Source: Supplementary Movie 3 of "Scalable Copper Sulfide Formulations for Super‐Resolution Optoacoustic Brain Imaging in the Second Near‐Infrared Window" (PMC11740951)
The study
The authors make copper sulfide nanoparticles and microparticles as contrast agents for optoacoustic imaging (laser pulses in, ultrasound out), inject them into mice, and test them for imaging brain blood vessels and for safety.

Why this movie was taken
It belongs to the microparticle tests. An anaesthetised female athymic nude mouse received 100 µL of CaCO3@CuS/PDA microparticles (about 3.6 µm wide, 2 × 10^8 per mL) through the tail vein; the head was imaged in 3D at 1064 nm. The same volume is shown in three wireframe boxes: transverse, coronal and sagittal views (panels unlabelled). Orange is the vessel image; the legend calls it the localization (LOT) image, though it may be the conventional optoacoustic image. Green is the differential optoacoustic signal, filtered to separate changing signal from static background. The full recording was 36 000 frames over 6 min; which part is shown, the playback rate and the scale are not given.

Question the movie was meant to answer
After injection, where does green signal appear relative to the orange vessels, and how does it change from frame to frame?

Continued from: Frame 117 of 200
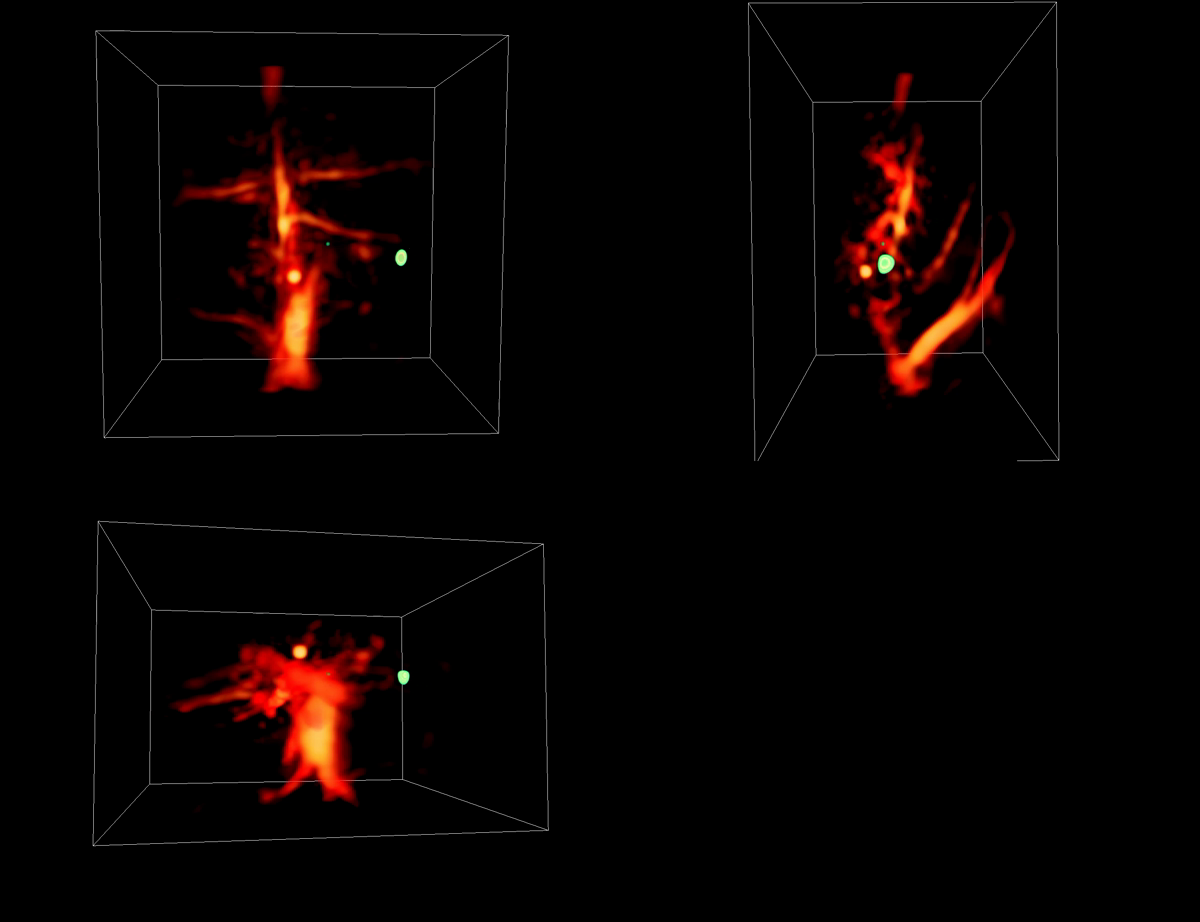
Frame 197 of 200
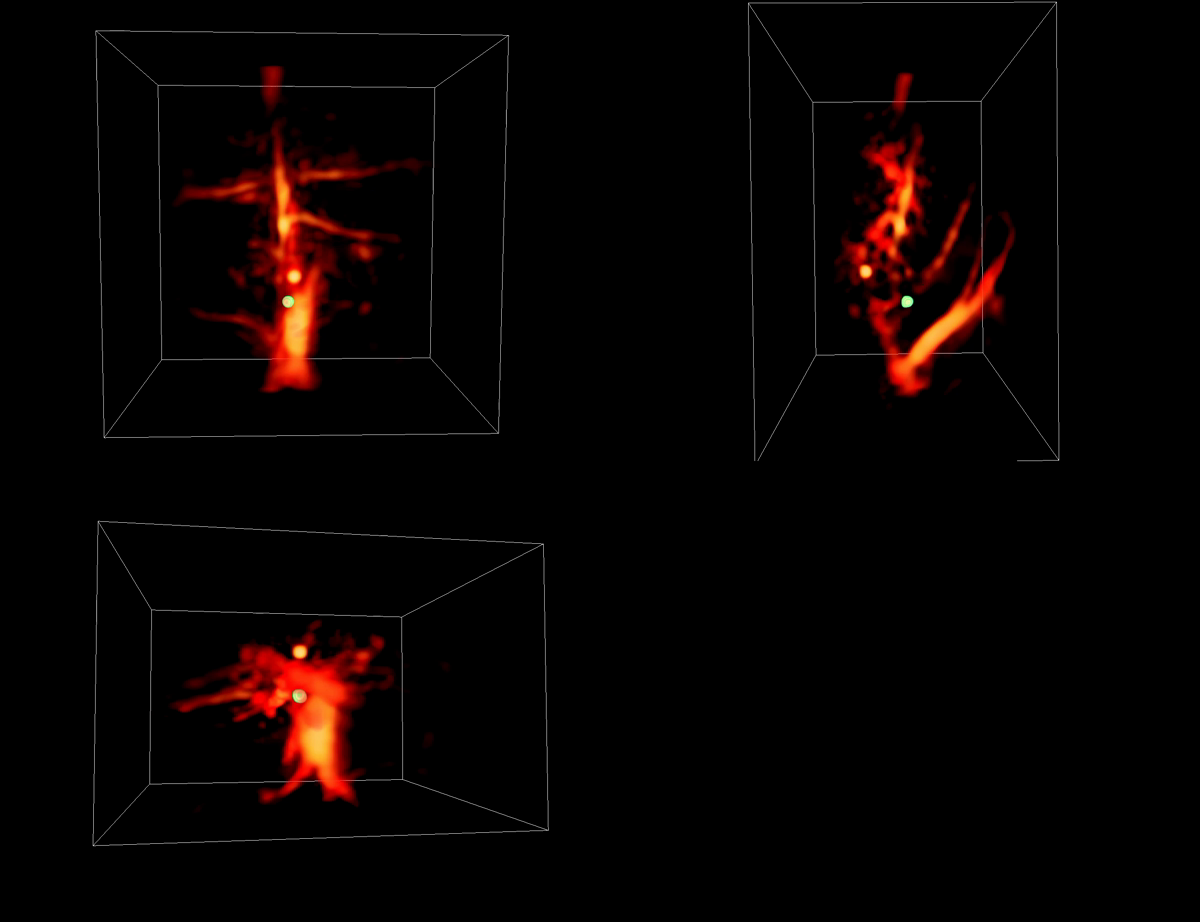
Blood brings the densest absorber traffic of the clip and then a lull, through vessels running in opposite directions. Up to seven points are present together. Several absorbers rise along the slender deep vessel and spread outward over both hemispheres, as arterial branches would carry them. Others travel inward along both rostral branches, and along an unresolved caudal route opposite the caudal lateral branch to the trunk, as draining veins would. A large, irregular signal near the midline breaks into three points that separate, so some large signals are close neighbours rather than one big particle.

Passage is not uniform. The far lateral absorber slows, sinks slightly, stays almost in place for about fifteen frames and fades. On the second outward route, one sinks and then holds its position for nearly twenty frames while others keep moving. Entry into descending arterioles, or temporary holding at capillary entrances, could explain both. Their disappearance may mean onward passage, but the differential filter could also remove a particle that stays still longer.

At the end, a single absorber leaves the caudal end of the slender deep vessel and rises just caudal to the fixed bright spot. The lower count need not mean clearance from the blood.

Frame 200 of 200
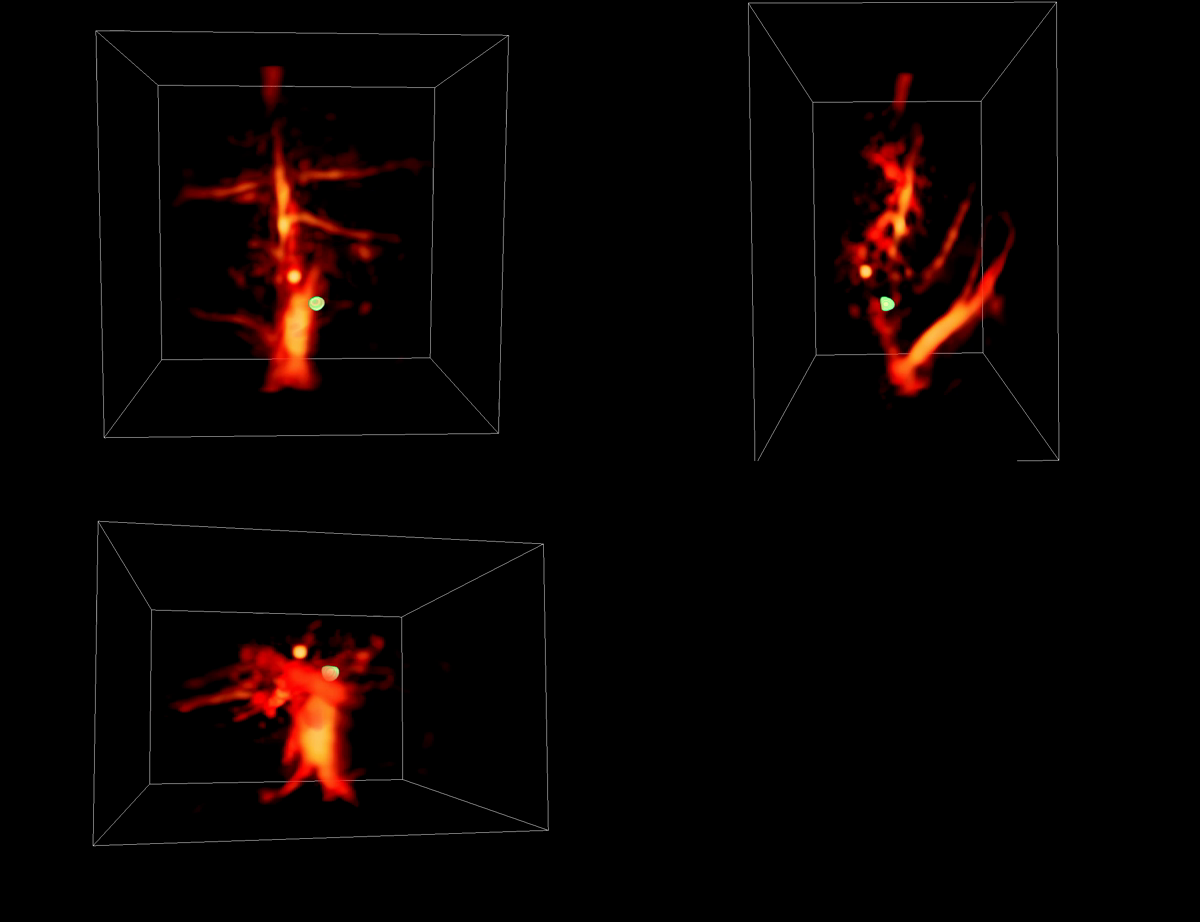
Blood carries an absorber up from the deep midline and then outward toward the cortex. The signal first rises toward the surface while staying close to the midline, then turns sideways with little further ascent and almost no rostral or caudal shift. It starts nearly on the midline and ends over the hemisphere opposite the caudal lateral branch. The sagittal view makes it seem to approach the superficial sinus, but from above it lies to one side, so it has probably not drained into it.

Earlier absorbers made the same turn at this place after leaving the slender deep vessel, so this is probably one of its arterial branches, rising through the fissure between the hemispheres and then running over the cortex. The signal enlarges and becomes briefly angular, suggesting a cluster or neighbouring particles. A faint speck beneath the fixed bright spot is too brief to interpret. At the clip's end, delivery is still intermittent, with no visible accumulation.

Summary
Blood carries rare, strongly absorbing microparticles among far more numerous red cells, into the brain by arteries and out by veins. Times are frame numbers because the playback rate is unknown; about every seventh frame repeats the one before. At frame 1 only the static vessel image is present. From frame 3 isolated absorbers appear, and their number then rises and falls without a bolus front, from none to as many as seven at once (busiest in frames 131–172). Arterial supply is seen as absorbers that climb caudally along the slender deep vessel and then spread outward over the cortex (frames 29–38, 89–97, 158–165, 196–200). This vessel is probably the azygos pericallosal artery, in which droplets have been detected in other mice (PMC10275987). Venous return is seen as inward travel to the midline trunk along the caudal lateral branch (50–55), both rostral branches (70–90) and an unresolved caudal route on the other side (135–147). A few absorbers slow, sink and almost stop (26–42, 121–136, 147–164). No build-up is visible by frame 200, though the filter could hide particles that stay still for longer.

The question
The movie answers this largely. Differential signal is absent at frame 1, then appears as compact points that come, go, move and change in size. Some move on vessels in the vessel image: the caudal lateral branch, both rostral branches and, closely, the slender deep vessel. Others follow repeatable routes beside or between them, such as the two outward routes starting below the fixed bright spot and a path just caudal to one rostral branch, probably arteries the vessel image does not show. From frame to frame many points advance in even steps that agree in all three views, which supports flow rather than noise. Without a pre-injection control, injection time or scale, particle identity and absolute speed remain unproven.

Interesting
First, arterial and venous flow can be separated by direction alone. Outward and inward paths run almost side by side near a rostral branch (inward 82–86, outward 91–94); I am fairly confident. Tracking the full recording, then checking paths for cardiac pulsation and against an arterial label, would test this.

Second, some absorbers slow more than tenfold and sink, one holding its place on the second outward route for nearly twenty frames (147–164) while others keep moving. They may enter descending arterioles or pause at capillary entrances; confidence is low. With absorbing droplets of about 5.5 µm, two-photon imaging found fewer than 1% arrested in brain capillaries (PMC10275987). Dwell times in unfiltered data, and two-photon imaging of fluorescent particles of the same size, could separate these.

Third, signals differ greatly in size and outline. One large, irregular signal near the midline breaks into three diverging points (142–145), so at least some large signals are unresolved neighbours; whether particles also clump in blood is open, and depth and light delivery may contribute. Measuring aggregation in mouse blood and comparing depth-corrected amplitudes with single-particle phantoms would test it.

